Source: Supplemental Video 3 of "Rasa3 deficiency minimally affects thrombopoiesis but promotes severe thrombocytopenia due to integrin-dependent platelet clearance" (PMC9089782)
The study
The authors use mice with mutations in Rasa3, a negative regulator of the small GTPase Rap1, which have very low platelet counts. They ask how platelet production by megakaryocytes and platelet clearance each contribute.

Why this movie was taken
It is the control (R3+/+, normal Rasa3) in an ex vivo proplatelet formation assay; a companion movie shows Rasa3-mutant marrow. Bone marrow was flushed from femurs, cut into 1 mm pieces, stained for 30 min with anti-GPIX-AF488, and placed in buffer at 37°C in a fibronectin-coated glass-bottom dish. Green is GPIX, marking megakaryocytes and platelets; grey is transmitted light (differential interference contrast). Single panel. Images were taken every 5 min; the printed clock runs from 00:00 to 08:30 (hours:minutes, consistent with 103 frames). Scale bar 100 µm. No structures are labelled in the frames.

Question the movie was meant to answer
How do GPIX-labelled megakaryocytes in control marrow explants behave over several hours, in number, position and shape?

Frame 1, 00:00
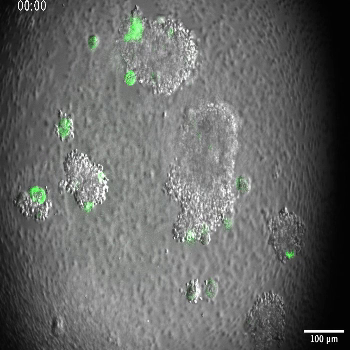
Megakaryocytes are the platelet-producing cells of the marrow: large, polyploid, and stocked with an internal demarcation membrane system that supplies surface for platelets. In marrow they normally sit against sinusoids and push microtubule-driven proplatelets into the blood, where platelets are released. GPIX, part of the GPIb-IX-V von Willebrand factor receptor, marks this lineage. Here the vessels and flow are gone, so the explants test what megakaryocytes do on their own: leave the tissue, stay round, or extend proplatelets. Rasa3 normally restrains Rap1, which activates integrins, including those that can bind the fibronectin on this dish; these control cells keep that brake.

At the start, the megakaryocytes look resting. The marrow survives as compact clumps of small, unlabelled haematopoietic cells, with GPIX-positive cells mostly at their margins and a few lying free or in small clusters. The clearest are rounded and roughly 30–40 µm across, far larger than their neighbours; one has a bright rim, as expected for surface GPIX. No proplatelet-like extensions are evident. Faint spots inside the largest pieces could be platelets or buried megakaryocytes, since the antibody probably penetrated poorly in 30 minutes, so the visible count may underestimate the total.

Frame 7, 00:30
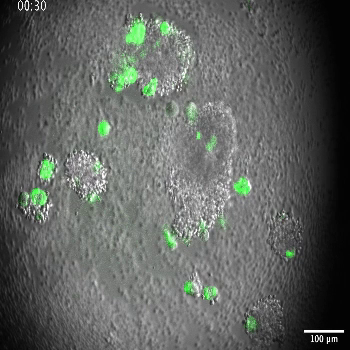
Megakaryocytes are becoming exposed at the marrow margins, while loose ones settle onto the dish. What appears to be one free megakaryocyte travels roughly 200 µm in the first 10 minutes, stays rounded, shifts once more and is still from 00:20. A small marrow clump carrying GPIX-positive cells moves the same general way early, then slows. That speed is far beyond megakaryocyte crawling, so fluid probably carried them; stopping could reflect settling or early integrin attachment to fibronectin.

More GPIX-positive cells now line the explants, but not all came from within: one group appears beside the upper piece at 00:15 and joins its edge by 00:20. At the lower end of the largest piece, by contrast, a megakaryocyte emerges at the margin and elongates to about 60 µm, perhaps squeezing out of the tissue. It is too thick to call a proplatelet. GPIX also brightens in cells that hardly move, more likely through focus or continued antibody binding than new receptor synthesis.

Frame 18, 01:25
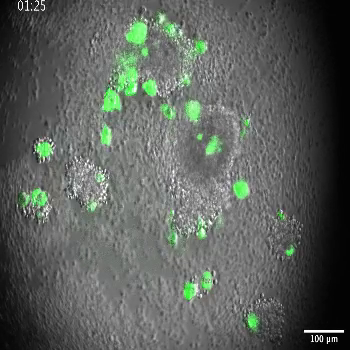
The megakaryocyte at the largest explant's lower corner now makes the first proplatelet-like shape. At 00:35 its body, about 40 µm across, tapers into a thin GPIX-positive shaft roughly 45–50 µm long, pointing away from the tissue. The process is shorter and upright by 00:40, and the cell is compact by 00:45. Continuity with the body favours a true extension, but its quick loss means retraction, or passing drag on a pliable cell, cannot be separated. The cell then dims. At 01:25 a thin, broken GPIX thread with a bright tip lies above it along the tissue edge; cell and thread together span about 95 µm. No beads are resolved along a continuous shaft.

The free megakaryocyte becomes angular from about 01:00 and pointed by 01:25. It barely moves while a marrow clump drifts through nearby around 00:50 and a small GPIX-bearing clump is displaced and returns, so it is probably held, perhaps by integrins on fibronectin. The cell beside the largest explant becomes smoother and rounder instead.

At the upper explant, a GPIX-positive lobe pushes from the lower margin at 01:15 and is still there at 01:25, when a broad, angular megakaryocyte about 50 µm across lies just outside. The broad cell is therefore a separate arrival, and drifting in is likelier than emergence of that lobe. A dim round cell between the explants gains GPIX signal, through focus or antibody uptake.

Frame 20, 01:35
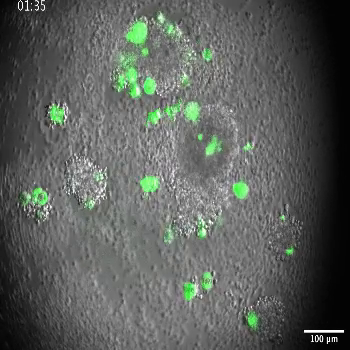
Weakly attached megakaryocytes are being swept around while the large explants stay put, so most of this displacement is probably fluid transport rather than migration. Both the broad megakaryocyte outside the upper explant and the pointed free one are displaced by 01:30. Matching them by size, the broad cell travels roughly 150 µm and then almost 90 µm more, becoming smoother and more compact. The smaller one moves toward the largest explant and ends beside another GPIX-positive cell. A small marrow clump shifts about 100 µm, in a different direction. The earlier suggestion that the pointed cell was held on fibronectin now looks wrong, or its attachment was weak and reversible.

The row of GPIX signal beside the largest explant looks beaded, but it includes cells that have just come together, so it is not good evidence of a proplatelet. At the upper explant, a marginal megakaryocyte separates by 01:30 and remains nearby, suggesting that loosened cells can be shed from the tissue edge. The rounded megakaryocyte beside the largest explant barely changes.

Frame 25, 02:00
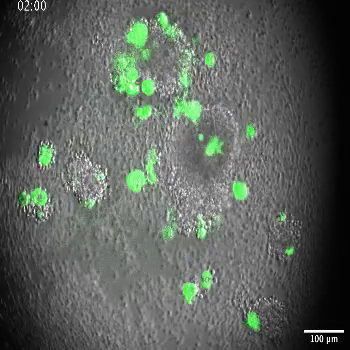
A second megakaryocyte, the smaller one between the explants, now takes a proplatelet-like shape. It separates from its neighbour by 01:40, confirming that the beaded row was an assembly of cells. It then turns ragged, shows a short tail at 01:50, and by 01:55 stretches into a tapering, forked shape over 80 µm long. At 02:00 a compact body remains near the upper explant, while a lumpy GPIX-positive strand about 80–90 µm long lies against the broad megakaryocyte. The strand may be a detached piece of the extension. In other studies, microtubule sliding drives such elongation and shear promotes release. But it is thick and appears between frames, so passive stretching, cell break-up or another cell drifting in remain possible.

At the largest explant's lower corner, a thin GPIX thread is again visible above the megakaryocyte at 01:40, 01:50 and 02:00, running along the tissue edge. Its return in the same place makes a standing process or tether likelier than a passing fragment.

The broad megakaryocyte turns angular at 01:45, then re-rounds with a short tail that is gone by 01:55, so its shape change is reversible. A small GPIX-positive clump still shifts about 100 µm, mostly between 01:45 and 01:55, so passive transport continues.

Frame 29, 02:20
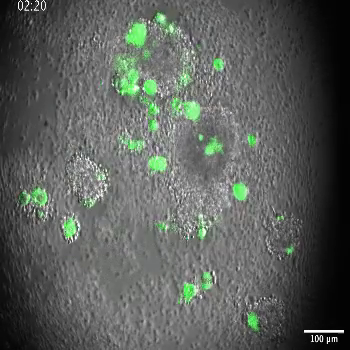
A megakaryocyte beside the upper explant is probably remodelling or breaking up. The compact body left there becomes tapered at 02:05, a rounded piece sits below it from 02:10, and by 02:20 lumps of GPIX signal form an interrupted chain about 70 µm long. Proplatelets are beaded too, but the lower piece is roughly 25–35 µm across, far larger than a platelet-sized swelling. Fragmentation, or a small cell drifting alongside, therefore fits as well as true extension.

The detached strand separates from the broad megakaryocyte, turns and bends, but measures only about 50–70 µm. GPIX in stationary cells also looks about a quarter dimmer at 02:05, 02:10 and 02:20, so faint ends may be missed; the shortening is only weak evidence against active proplatelet elongation. At the largest explant's lower corner, the thin GPIX thread is clear again at 02:15, beside the cell that lies below it.

After shifting about 65 µm by 02:05, the broad megakaryocyte stays nearby, becoming pointed, then lobed, then compact, consistent with reversible cortical contractility. Fluid still carries loose tissue: a GPIX-positive cell with adherent small marrow cells jumps almost 200 µm between 02:15 and 02:20, while the large explants stay anchored.

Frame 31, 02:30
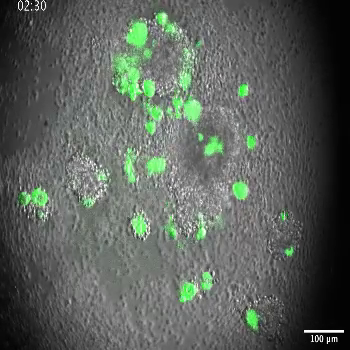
The corner megakaryocyte of the largest explant now shows its thin process most clearly. The cell is elongated and tapered, and at 02:25 a fine GPIX thread about 50 µm long runs along the tissue edge beside it. At 02:30 a shorter, thicker part of the thread meets the cell, with faint spots beyond it and another spot below. The thread has been visible repeatedly since 01:25 in the same place, so it is a persistent proplatelet-like process or an adhesive tether rather than a one-frame event. It does not lengthen steadily, and its join to the cell is not resolved in every frame.

The detached strand again measures about 90 µm and swings upright while drifting past the broad megakaryocyte. Its earlier shortening was therefore probably folding, tilting or dimming, and is weaker evidence against a proplatelet. Beside the upper explant, the broken chain does not lengthen; its lumps round up, favouring fragmentation or separate cells.

Fluid still moves loose cells: the megakaryocyte with adherent marrow cells shifts about 50 µm, then almost 200 µm, keeping its coat.

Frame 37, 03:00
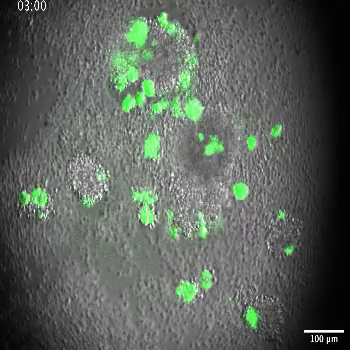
Free megakaryocytes are clustering and reshaping without clearly extending proplatelets, while the corner cell keeps its thin process. The detached strand is swept toward the upper explant by 02:35, as is the megakaryocyte carrying marrow cells. They meet around 02:40–02:45, then move back and turn together. Staying paired suggests adhesion, though tangling is possible. The strand shortens to about 60 µm and becomes lumpy, more like folded or fragmenting cell material than a growing proplatelet.

Beside the upper explant, the broken chain does not elongate. A marginal megakaryocyte separates, briefly stacks against the lower rounded piece, and by 02:50 they are distinct again. This favours separate cells or large fragments over one proplatelet, and supports shedding from the tissue edge.

The broad megakaryocyte squares off, rounds, then lengthens to roughly 65 µm, probably through cortical remodelling. At the largest explant's lower corner, the tapered cell and its thread persist in every frame, together spanning roughly 75–105 µm. The thread widens into a streak by 03:00 but does not lengthen steadily, so a held process or tether fits better than a continuously growing proplatelet. The rounded megakaryocyte alongside the explant barely changes.

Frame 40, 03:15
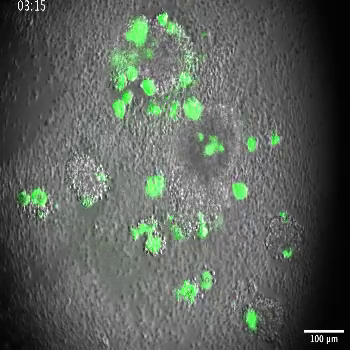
Adhesion, rather than proplatelet growth, is probably keeping the free megakaryocyte and the detached strand together. Between 03:00 and 03:15 the cell and strand swap places twice, turning through very different orientations without parting. This strengthens the case for adhesion over chance contact, although tangling remains possible. The strand bends into a lumpy arch without lengthening, as a passive, flexible fragment would.

The broad megakaryocyte is still unattached: it is carried about 110 µm by 03:05, most of the way back towards its start by 03:10, then away again. Its elongated body becomes wedge-shaped, then compact and boxy, so the lengthening was reversible, through cortical contraction or tumbling.

At the largest explant's lower margin, an elongated GPIX-positive streak gives way by 03:05 to a rounded body and a small separate spot, suggesting retraction or break-up. Beside the upper explant, two touching cells move about 25–30 µm away from their marginal neighbour, confirming that it is separate from them. The rounded megakaryocyte beside the largest explant stays put.

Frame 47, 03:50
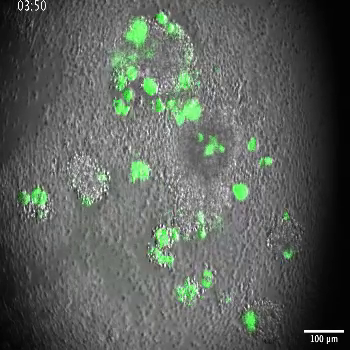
Beneath the largest explant, one of two neighbouring anchored megakaryocytes begins to fray. Its compact body, about 60 µm across, becomes a ragged outline of roughly 65–75 µm with faint GPIX specks at its margin, while its core stays in place and its neighbour stays smooth. Passive transport cannot explain that difference. Early remodelling toward proplatelets fits, but blebbing or fragmentation of a damaged cell fits too.

Loose megakaryocytes are still being tumbled. The free cell and strand keep swapping places without parting, even after reaching the largest explant's lower margin by 03:40. This again favours adhesion between them, and small marrow cells cling to both. The strand straightens to roughly 90 µm by 03:25 but folds back to about 60 µm by 03:50, so it flexes rather than grows.

The broad megakaryocyte has a short pointed process at 03:25 that is gone by 03:30, then turns oval and boxy as it is carried back and forth; reversible cortical protrusion or drag is likely. At the upper explant, a GPIX-positive lobe appears beside the large marginal megakaryocyte by 03:40 and juts outward by 03:50; it may be a bulge or a second cell pressed against it. The rounded megakaryocyte beside the largest explant stays unchanged, perhaps attached.

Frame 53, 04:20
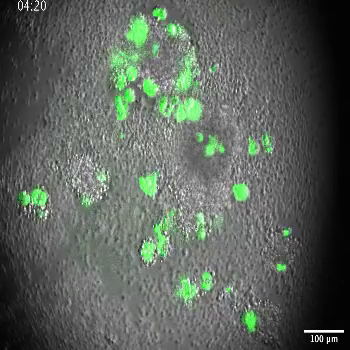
A small free megakaryocyte, or a fragment of one, near the largest explant's outer side is now remodelling or breaking up. Compact at 03:50, it turns ragged, thins and stretches to roughly 70 µm by 04:10, looks forked and speckled at 04:15, then shortens to about 50 µm beside its oval neighbour. Thinning and branching fit early proplatelet remodelling, but the shortening and patchy GPIX favour fragmentation or tumbling.

At the largest explant's lower margin, the free cell and strand still swap places, then settle from 04:10. The chain of over 100 µm now reaching the tissue is not one growing proplatelet: the strand has aligned with a marginal GPIX-positive piece that was separate at 04:05.

The broad megakaryocyte goes from oval to boxy to wedge-shaped, again without sustained extension. GPIX signal broadens along the upper explant's inner-facing margin from 04:10, perhaps as buried megakaryocytes become exposed or enter focus. The rounded megakaryocyte beside the largest explant remains unchanged.

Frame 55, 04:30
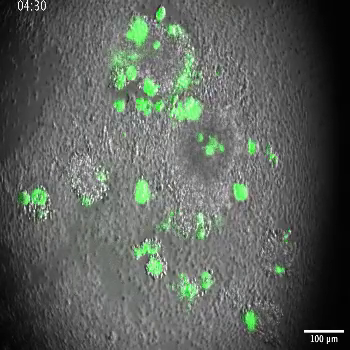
Near the largest explant's outer side, the small free megakaryocyte, or fragment, is thinning into a narrow, spotty strand. It lies across as a streak about 40 µm long at 04:25, then swings to a steep slant of roughly 50 µm by 04:30. That is slender enough to resemble a released proplatelet. But it hardly lengthens and its GPIX signal becomes sparser, so break-up, or a thin piece turning edge-on, fits at least as well.

The chain at the largest explant's lower margin comes apart by 04:25. The free cell and strand swap places twice and stay paired, while the marginal piece stays on the tissue, confirming that they were only touching.

At the upper explant's lower edge, two neighbouring GPIX-positive cells part. One looks ragged and star-shaped at 04:25, but by 04:30 a compact cell and a lumpy one lie about 60 µm apart, suggesting loose contact and transient cortical protrusions. The broad megakaryocyte loses its wedge shape and becomes a smooth oval, so its corners were again reversible.

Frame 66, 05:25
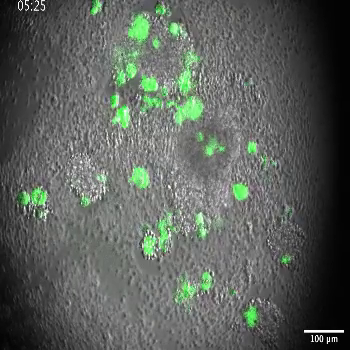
The anchored megakaryocyte beneath the largest explant now shows its clearest remodelling. Its ragged margin throws out a fan of GPIX specks that reaches roughly 60 µm from the core at 05:05–05:10, then draws in or disperses by 05:20–05:25. The core does not travel and the neighbour a cell's width away stays smooth, so this is a change in one cell rather than drift. Patchy proplatelet extension fits, as does fragmentation; no continuous thin shaft is resolved. At the explant's lower corner, the marginal GPIX-positive piece dwindles to small spots by 04:35–04:40, through break-up, loss or focus.

Near the largest explant's outer side, the small megakaryocyte or fragment lies ragged against or close to its oval neighbour from 04:40. It briefly forms a curved tail there at 05:05, then dwindles to a few faint specks by 05:25. Break-up is the better explanation, since no sustained shaft lengthens first, though some pieces may have drifted out of focus. The neighbour ends small and round.

At the upper explant's lower edge, the lumpy megakaryocyte becomes ragged by 05:00–05:15, and a broken row of GPIX lumps about 75 µm long lies there by 05:25. A bright megakaryocyte newly beside it, and another beyond the explant, probably drifted in after 05:15.

The broad megakaryocyte rounds, becomes notched and wedge-shaped at 05:15, then rounds again. The paired cell and strand still rotate together, while the rounded megakaryocyte beside the largest explant stays unchanged.

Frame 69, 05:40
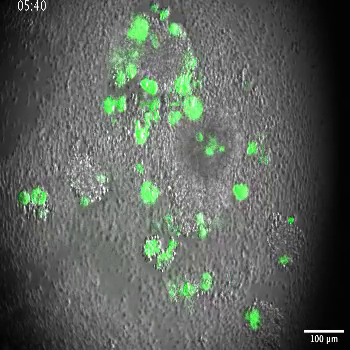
The anchored megakaryocyte beneath the largest explant now carries a ragged side arm. GPIX material reaches out to one side by 05:30, and the whole cell spans about 75–85 µm by 05:40, still without its core moving. The arm points a different way from the earlier fan, so it is flexible and probably swayed by fluid, but it remains attached.

The broad megakaryocyte again makes only short-lived extensions, probably through cortical contraction or tumbling. It is notched with two horns at 05:30, then tapered with a fine tail pointing toward the paired strand at 05:35. By 05:40 it is round and the tail is gone. A GPIX-positive body about 20 µm across now lies some 60 µm away; it could be a shed fragment, but one could equally have drifted from the upper explant.

Near that explant, the newly arrived bright megakaryocyte shifts about 70 µm by 05:30, then stays against the broken row. The resulting forked chain, over 100 µm long, is therefore an assembly rather than one growing proplatelet. The lobe on the large marginal megakaryocyte becomes a distinct round body, favouring a second cell over a bulge.

By the largest explant's outer side, specks persist and the small neighbour turns ragged, so break-up may continue. The paired cell and strand still pivot together.

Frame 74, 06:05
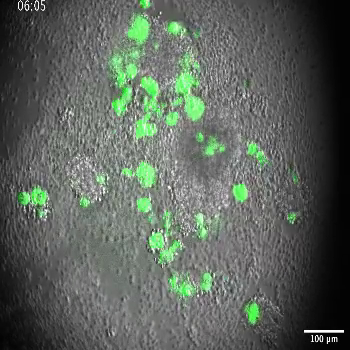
The broad megakaryocyte still behaves as a loose cell with a pliable cortex rather than one making proplatelets. It is carried almost 50 µm toward the largest explant's lower end by 05:45, and its short points at 05:45 and 05:55 vanish within one frame. By 06:05 a broad GPIX-positive body lies higher up with a smaller round one, about 40 µm across, below it. The broad cell has not visibly shrunk, so arrival of a second megakaryocyte, perhaps shed from the changing cluster at the upper explant, fits better than division or splitting.

By contrast, the anchored megakaryocyte beneath the explant keeps extending ragged material: its arm swings upward by 05:55, and the cell spans up to about 95 µm at 06:00 while its neighbour stays smooth.

The strand lines up with marginal GPIX-positive pieces from 05:45 to 06:00, then bends away, still paired with its cell: again contact, not growth. Near the largest explant's outer side, the specks form a loose beaded row at 05:55, and a compact lump replaces them by 06:05, so my break-up reading was probably too strong; focus or tumbling may explain the earlier dimming. A small marrow clump turns and shifts about 100 µm after 05:55, so passive transport continues, while the rounded megakaryocyte stays unchanged.

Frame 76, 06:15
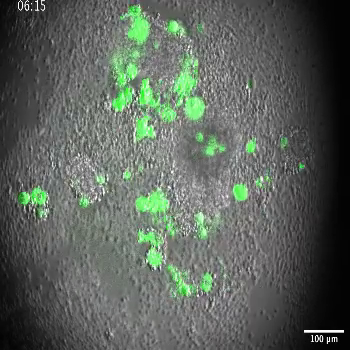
Two free megakaryocytes have come together beside the largest explant, which supports a second cell arriving earlier rather than one cell splitting. The upper, broad body drops about 70 µm by 06:10 and meets the smaller round one, which hardly moves. They remain in contact at 06:15 with separate outlines, though one more frame is too short to show adhesion.

Below the explant, the anchored, frayed megakaryocyte draws its ragged arm into a tapering shape by 06:15, spanning roughly 85 µm. The arm has been present and changing direction for some time, its core is still in place and its neighbour is smooth, so tumbling or a chance line-up of loose fragments is unlikely. Proplatelet-type remodelling is the better reading, though the arm is broad and patchy and fragmentation of the cell remains possible. Near the outer side, the compact lump leaves its neighbour and becomes specks again, some 65 µm away by 06:15, consistent with break-up or tilting.

Fluid still moves loose tissue: a marrow clump shifts about 120 µm, and a megakaryocyte with attached marrow disappears from view by 06:15. The paired cell and strand keep rotating, while the rounded megakaryocyte beside the explant stays unchanged.

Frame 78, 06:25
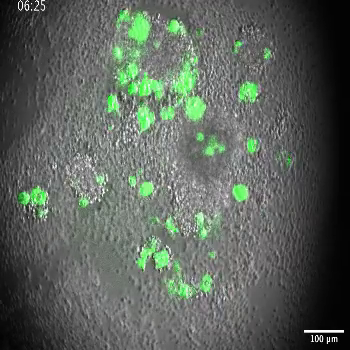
The two free megakaryocytes beside the largest explant were only in transient contact. By 06:20 the broad one has slid about 80 µm up past its smaller neighbour and lengthened to roughly 70 µm. By 06:25 it has left, while the smaller cell stays smooth and round. A ragged megakaryocyte about 50 µm across appears on the explants' far side, over 300 µm away. It may be the same cell, but the jump is too large to match safely. A marrow clump with two GPIX-positive spots probably also travels nearly 300 µm, so fluid still dominates movement.

Below the explant, the anchored megakaryocyte's arm persists but does not clearly grow. It broadens at 06:20, with the cell still spanning about 85 µm, then swings sideways and looks lumpier by 06:25. Lasting attachment argues against loose fragments, while its breadth and lumpiness argue against a mature, thin proplatelet. At the upper explant's lower margin, megakaryocytes regroup into a row as a neighbour moves off, while diffuse GPIX on its outer flank resolves into a compact body, through rounding or focus. The paired cell and strand rotate together, and the stationary rounded megakaryocyte remains unchanged.

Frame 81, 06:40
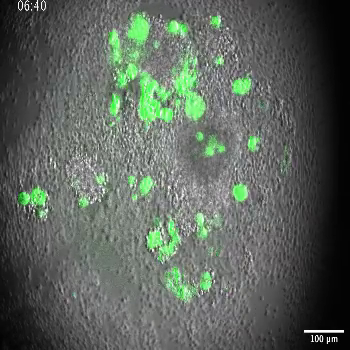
Loose megakaryocytes are collecting at the upper explant's lower edge, probably as fluid pushes them together and brief adhesion holds them. The cell outside the margin turns ragged and touches its small lobed neighbour by 06:30. By 06:40 it has joined the marginal cells in a column roughly 120 µm long. This column is broad and built from cells that were separate, so it is not a proplatelet.

The anchored megakaryocyte beneath the largest explant keeps its curved, ragged arm and spans almost 100 µm at 06:40, beside its unchanged neighbour. Attached, patchy remodelling therefore continues, without a thin beaded shaft that would settle proplatelet formation.

The megakaryocyte on the explants' far side lengthens to about 60 µm, becomes pointed, then is oval again by 06:40, so its protrusion is reversible. Nearby, faint GPIX-positive specks become a thin, spotty streak, about 70 µm long at 06:40. That is slender enough for a released proplatelet, but no parent cell is visible, and a fragment turning edge-on fits equally well.

The paired cell and strand swap places by 06:30 and again touch the largest explant's lower margin. The small round megakaryocyte alongside becomes oval, shifts about 35 µm and mostly returns, so it is not firmly attached.

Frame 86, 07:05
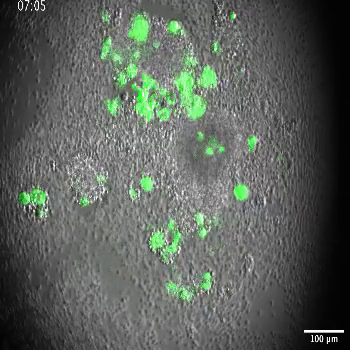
Free megakaryocytes are still gathering at the upper explant without extending proplatelets. The one on the far side turns angular by 06:45, is carried roughly 100 µm toward the tissue, mostly after 06:55, and ends boxy close to the margin. It covers about 70 µm in one 5-minute step, far too fast for crawling, so passive transport again fits. At the explant's lower edge, the column loosens into a lobed network with gaps, then rounded bodies. Its short spurs do not persist, consistent with loosely adherent cells rearranging.

The thin streak on the far side does not last: it becomes a compact spot at 06:50, a faint streak again at 06:55, then a speck. A tumbling fragment is now likelier than a released proplatelet. Below the largest explant, the lumpy group loses its curved arm and shrinks to two smaller GPIX-positive lumps, through continuing break-up or loss of focus.

The paired cell and strand have stopped swapping places, perhaps lodged against the tissue. The rounded megakaryocyte beside the largest explant remains unchanged.

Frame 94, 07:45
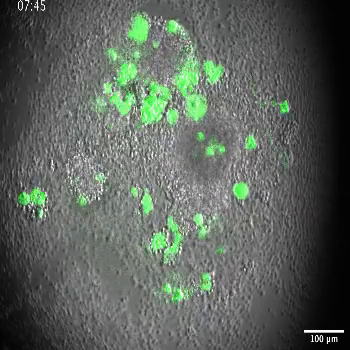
Megakaryocytes gathered at the upper explant's lower edge are packing together rather than making proplatelets. Their lobed network keeps rearranging, then by 07:45 forms a broad mass about 80 µm across, with a second cluster farther along the edge. Contact between sticky cells could produce this; fusion cannot be inferred. The boxy far-side megakaryocyte becomes notched by 07:20 and then stays put and keeps that shape, so it may have attached near the margin.

Beneath the largest explant, the frayed megakaryocyte comes apart further: from 07:25 two lumps and a faint cloud of GPIX specks replace its single core, while its neighbour stays smooth. Break-up into large pieces fits best, whether or not some platelets are released.

The small round megakaryocyte beside the largest explant is carried roughly 50 µm by 07:15, then holds still as a tapered oval. Its short tip does not grow into a shaft, so weak anchorage is likelier than proplatelet formation.

A ragged GPIX-positive body present on the far side by 07:40 has a broken trail of specks about 60 µm long at 07:45. This resembles a beaded proplatelet, but drifting fragments fit equally well. The paired cell and strand remain lodged, and the rounded megakaryocyte is unchanged.

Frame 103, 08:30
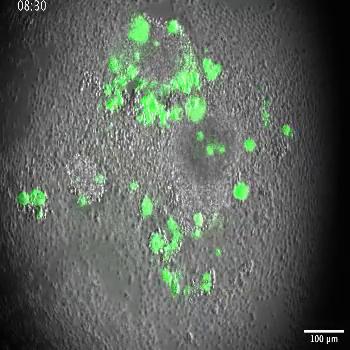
Megakaryocytes at the upper explant's lower edge remain loosely attached and still form no clear proplatelets. Their packed mass turns ragged by 08:00, touches its small oval neighbour around 08:10–08:15, then opens into separate lobes by 08:30. Short spurs come and go, which weakens my packing interpretation and favours continual rearrangement, perhaps with some fragmentation.

On the far side, a drifting GPIX-positive fragment touches the small megakaryocyte near the largest explant's outer side at 08:00 and lies beyond it as a short streak at 08:05. Specks gather there, and by 08:25–08:30 they form a slender, spotty chain about 80–90 µm long, apart from a second compact body. This resembles a released beaded proplatelet, but no shaft was seen growing steadily from a cell, so strung-out fragments remain equally likely. Below the largest explant, the lumps of the frayed megakaryocyte align into a broad strand about 75 µm long at 08:10 and 90–95 µm by 08:30, beside its unchanged neighbour.

The notched, tapered and rounded megakaryocytes hold position, consistent with anchorage. Over 8.5 hours, megakaryocytes became more evident around the explants through exposure, shedding and fluid transport. Most stayed compact; a few produced attached thin or ragged processes, and finer proplatelets could escape detection at this resolution.

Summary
Megakaryocytes make platelets by extending microtubule-driven proplatelets, normally into flowing sinusoidal blood. These explants have no vessels, so they test what control cells, whose Rasa3 restrains Rap1 and integrin activation, do unaided. At 00:00, a few rounded GPIX-positive cells sat mainly at explant margins. Many more were evident by 02:20, through exposure, shedding and drifting in, with focus or continued antibody binding contributing, since cells that did not move also brightened early. Loose cells often moved tens to hundreds of micrometres in 5 minutes, too fast for crawling, so fluid probably carried them.

Most shape changes in loose cells broke up, folded or reversed. Two cells behaved differently. One at the largest explant's lower corner put out a tapering process about 45–50 µm long at 00:35, lost it by 00:45, and had a thin thread beside it repeatedly from 01:25 to about 03:45. One anchored beneath that explant frayed from about 03:15, carried ragged arms from 05:05, spanned almost 100 µm at 06:40 and broke into lumps by 07:30. A rounded cell beside the explant stayed put from about 01:35.

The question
The movie answers this partly. Number: distinct larger GPIX-positive objects rose from about 4 at 00:00 to 12 by 00:15 and about 20 by 02:10, then stayed near that level; the early rise is mostly new visibility, touching cells merge, and arrivals prevent a count of cells leaving the marrow. Position: they lay mainly at or near explant margins; some stayed, while loose ones were carried about and gathered beside the upper explant (04:20, 06:15, 08:30). Shape: most stayed compact, and some became pointed, lobed or strand-like. Proplatelet formation is suggested but not proved: the process at 00:35 is continuous with its cell, the corner thread persists, and the spotty chain at 08:25–08:30 has no seen parent. In the companion mutant movie, cells also drift, but most stay compact and anchored ones hardly change; one field each cannot establish a difference. In an earlier explant study, released control megakaryocytes formed proplatelets, whereas cells with inactive Rasa3 spread but did not (PMC4072513).

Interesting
1. A megakaryocyte and a GPIX-positive strand stayed together from about 02:45 while turning and swapping places, with small marrow cells attached. This could reflect integrin- or GPIb-dependent adhesion. I am moderately sure they adhered; tangling is possible. Blocking antibodies and high-speed three-dimensional imaging would test this.

2. Two anchored megakaryocytes lay side by side beneath the largest explant; one frayed and broke up while the other stayed smooth to 08:30. Shared fluid and dish make drift a poor explanation, so maturity or damage may differ. The contrast is clear, its cause uncertain. Viability and ploidy dyes, tubulin imaging and microtubule inhibition would separate proplatelet formation from death.

3. Two GPIX-positive spots were visible over the largest explant's interior by 00:10, grew until about 02:00 and then persisted, as its marrow lost contrast. Thinning tissue may have uncovered buried megakaryocytes; confidence is low, because focus or delayed antibody binding could do the same. Confocal stacks with a genetic megakaryocyte reporter and antibody washout would distinguish exposure from staining.

